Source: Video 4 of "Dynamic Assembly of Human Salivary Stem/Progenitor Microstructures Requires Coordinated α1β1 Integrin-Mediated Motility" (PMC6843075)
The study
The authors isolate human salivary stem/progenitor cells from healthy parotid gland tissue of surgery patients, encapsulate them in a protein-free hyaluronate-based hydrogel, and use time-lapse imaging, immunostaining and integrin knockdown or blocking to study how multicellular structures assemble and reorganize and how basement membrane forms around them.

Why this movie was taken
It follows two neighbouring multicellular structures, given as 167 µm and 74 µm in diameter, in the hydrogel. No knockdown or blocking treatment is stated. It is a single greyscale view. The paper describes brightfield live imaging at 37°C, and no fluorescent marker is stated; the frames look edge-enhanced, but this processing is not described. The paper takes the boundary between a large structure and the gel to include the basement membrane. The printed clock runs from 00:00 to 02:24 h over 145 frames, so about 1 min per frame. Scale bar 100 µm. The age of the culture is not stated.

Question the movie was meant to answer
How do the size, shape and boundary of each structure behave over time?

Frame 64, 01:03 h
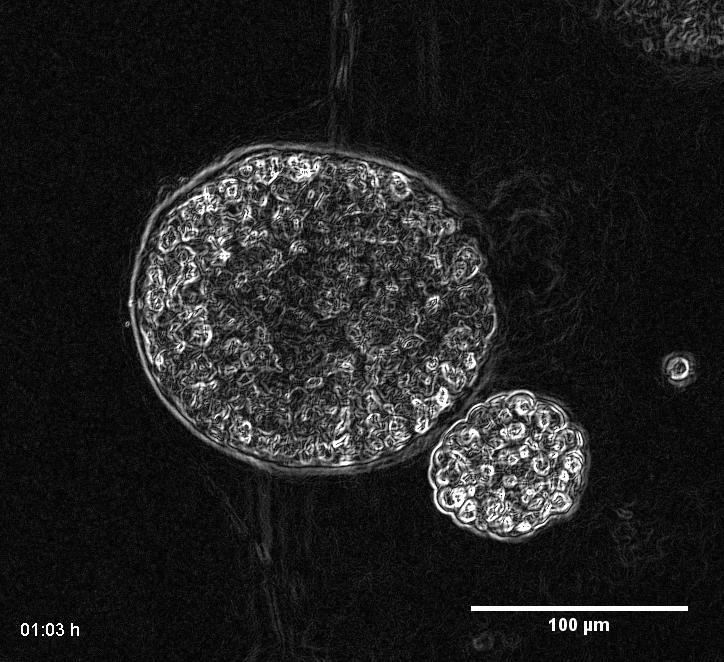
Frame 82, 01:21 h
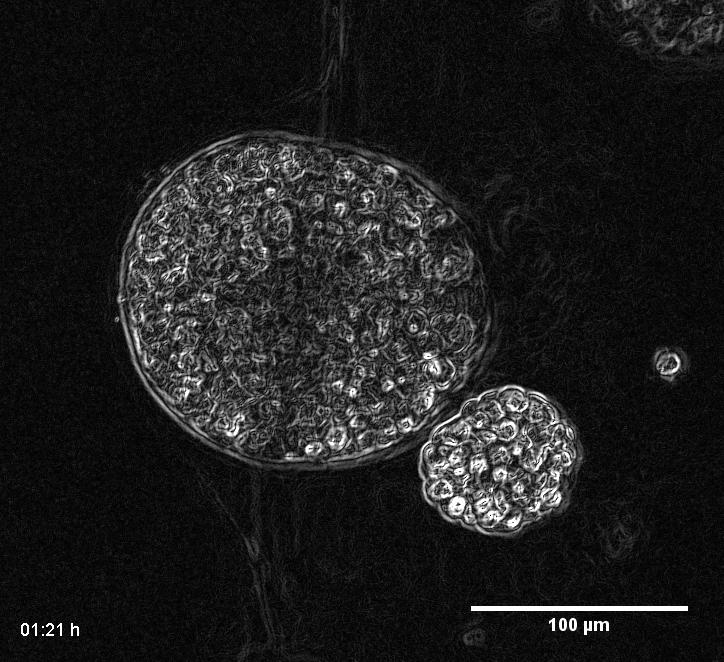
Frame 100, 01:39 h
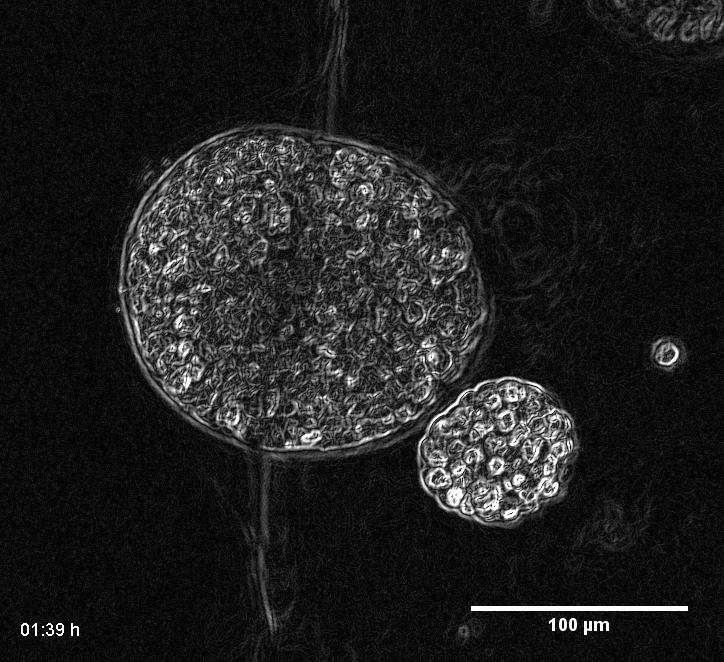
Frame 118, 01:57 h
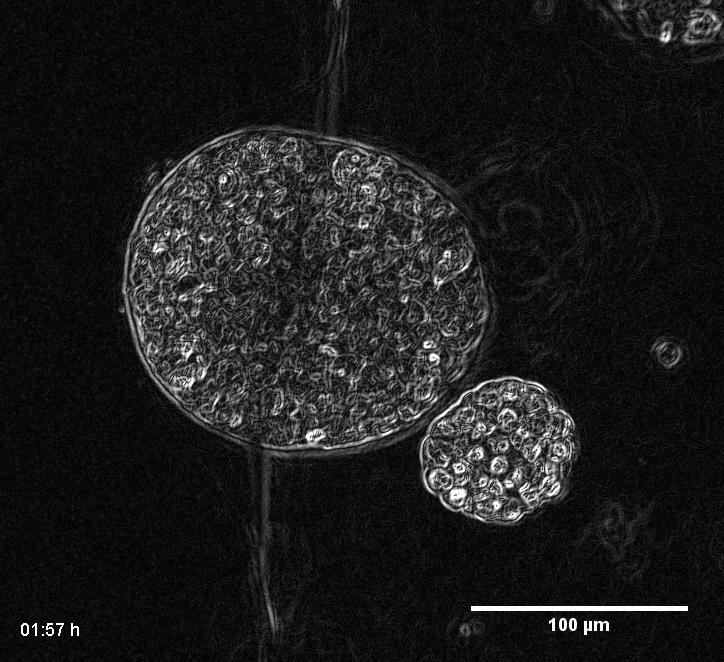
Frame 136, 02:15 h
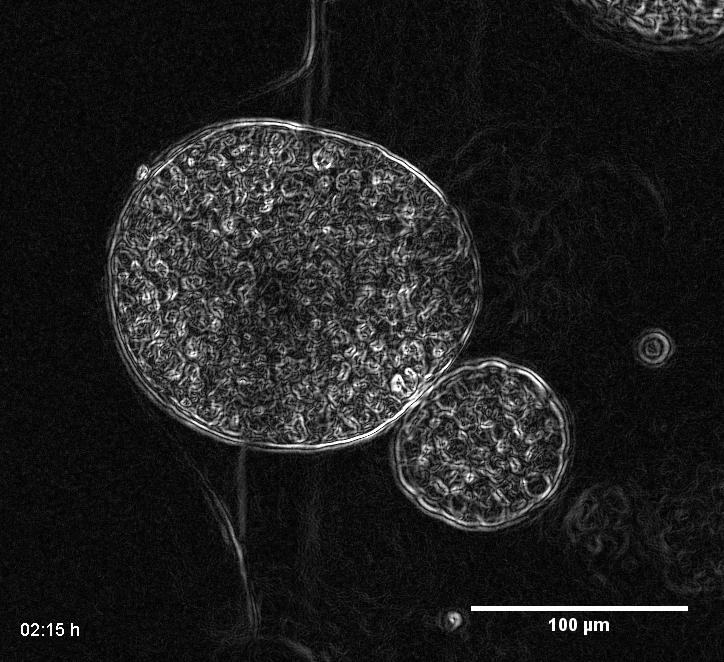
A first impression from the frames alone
Two clusters differing about twofold in diameter swell by a similar fraction in a similar time. Seen: the larger widens about 14% in about 4–5 min (01:00–01:05 h). The smaller widens about 16% in about 3–4 min (02:06–02:09 h), an hour later. Established: if water diffusing through a porous tissue or gel set the rate, time should scale roughly with radius squared. Inference: a diameter ratio near 2.2 predicts almost a fivefold difference in time, which is not seen. That points to a step timed at the cell level, such as near-simultaneous relaxation or water uptake by many cells, or to a common strain limit in the boundary. Two events at one frame per minute are weak evidence, so this is a hypothesis.

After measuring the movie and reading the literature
Cell clusters swell suddenly, then quieten inside
In 3 of 3 salivary cell clusters that swelled suddenly in two movies, cell movement inside dropped 2- to 6-fold within a few frames of the jump; whether the cells died, relaxed or became jammed was not tested.

What was not tested comes first: no viability dye, volume marker or perturbation exists in these movies, so the cause of the swelling is unknown.

Two balls of salivary progenitor cells lie side by side in a gel, and each swells once. The first reader saw a similar fraction and time in both and argued against water diffusion as the clock.

The jumps are real. The large ball widens 13-15% (frames 60-66) and the small one 15-16% in its fast phase (frames 125-131), while the neighbour does not rise. The match is looser than stated. From its true minimum the small ball rises 19-20% over 12-16 frames, so neither amplitude nor time then matches. A third ball, in Movie S3, rises 9%. The paper itself lists 36% and 59% by volume.

The minutes are doubtful: the caption and Fig. 4D need about 5 min per frame, not the printed 1 min. The ratio of durations survives.

Radius-squared timing is disfavoured, since the small ball was not faster and the middle-sized one was slowest. Three events with rises of a few frames cannot establish independence of size.

Looking inside gave something the paper does not mention in the passages read. In 3 of 3 swelling clusters, and in all four quadrants of each, internal motion fell: 6.1-fold, 2.8-fold and 2.3-fold (large, S3, small). The largest drop came 5-6 frames after the size step in each. While the large ball changed, the small one beside it kept moving. Motion added to the quiet frames was detected, so the method was not blind. Sectors of a cluster reached half-rise within 0.2-0.7 frame of each other, though the moving centre couples opposite sectors.

Evidence against full arrest: the small ball's fall is modest; the large ball's texture again changes after frame 105, perhaps by focus; S3's unswollen neighbour also quiets slowly. 

Collective loss of cell volume control is my preferred cause (about 50%, inference). Detergent-lysed breast acini swell 16% in perimeter in 7 minutes, then shrink (PMC4684506); but only one of three clusters here shrank back, and it later grew again. Living, taut or jammed cells are a serious rival (about 27%); smooth immotile ovarian spheroids are known (PMC8358442). The authors' membrane 'popping' under growth pressure gets about 15%, because all three clusters shrank before jumping.

The observation handed to me is in the source paper in its numbers. The size argument is a weak inference. The event-locked fall in motion, n=3, is the part worth following with a membrane-impermeant dye.

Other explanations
1. Living cells that relax actomyosin or take up water and then become taut or jammed: about 27%. For: contraction precedes; smooth immotile living spheroids exist (PMC8358442); partial 2.3-2.8x falls in 2 of 3 need not mean death; the large cluster re-expands late. Against: abrupt, and motion does not recover within 13-79 frames. 
2. Basement-membrane yield under growth pressure (authors' 'popping'): about 15%. For: boundary thins, Fig. 4 model. Against: 3 of 3 clusters shrink before the jump; motion falls after. 
3. Water entry limited by radius-squared diffusion: about 5%. Against: ordering in 3 events. 
4. Artefact: under 3% for the jump (neighbour does not rise, 3 of 3 repeat). About 10%, overlapping the others, that part of the motion fall comes from a changed optical layer.

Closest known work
Nearest: PMC6843075 (source, opened in passages): same events, sizes, amplitudes, times; growth and membrane popping. What remains as new: the fall of internal motion at each jump (3 of 3), and the clock mismatch. 
PMC4684506 (opened in passages): induced detergent lysis of MCF10A acini, 16% perimeter swelling in 7 min then shrinkage; similar amplitude; differs in being induced, in another tissue, no motion measured. 
PMC8358442 (opened in passages): ovarian moruloids with motile cells become smooth blastuloids with immotile cells and a basement-membrane-like coat; same pairing; differs in slow maturation and a lumen. 
PMC12590526 (opened in passages): reversible lumen-driven volume oscillation; differs in lumen and reversibility. 
PMC10657445 (opened in passages): swelling as a step in necrosis of single cells. 
PMC8649806 (abstract only): poroelastic volume dynamics of single cells. 
I found no report of spontaneous cluster swelling with simultaneous arrest in 8 searches of open papers, which is a limited search.

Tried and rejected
Zoom/focus/drift (rejected for the jump: neighbour does not rise). Radius-squared timing (disfavoured, 3 events). Common strain limit (disfavoured). Printed minutes at face value in S3/S4 (rejected). First S3 scale bar was wrong, two objects joined; replaced in a check. Lag-10 texture correlation after f105 in S4 not used: it falls in both clusters together, probably a focus shift; lag-5 also falls then (large 0.93 -> 0.45), which counts against complete arrest although frame-to-frame flow stays low. My first report said '3- to 8-fold' and 'every cell'; the direct test gives 2.3-6.1 fold and no single-cell evidence, so both were narrowed. General quieting was considered: S3's neighbour does quiet slowly.

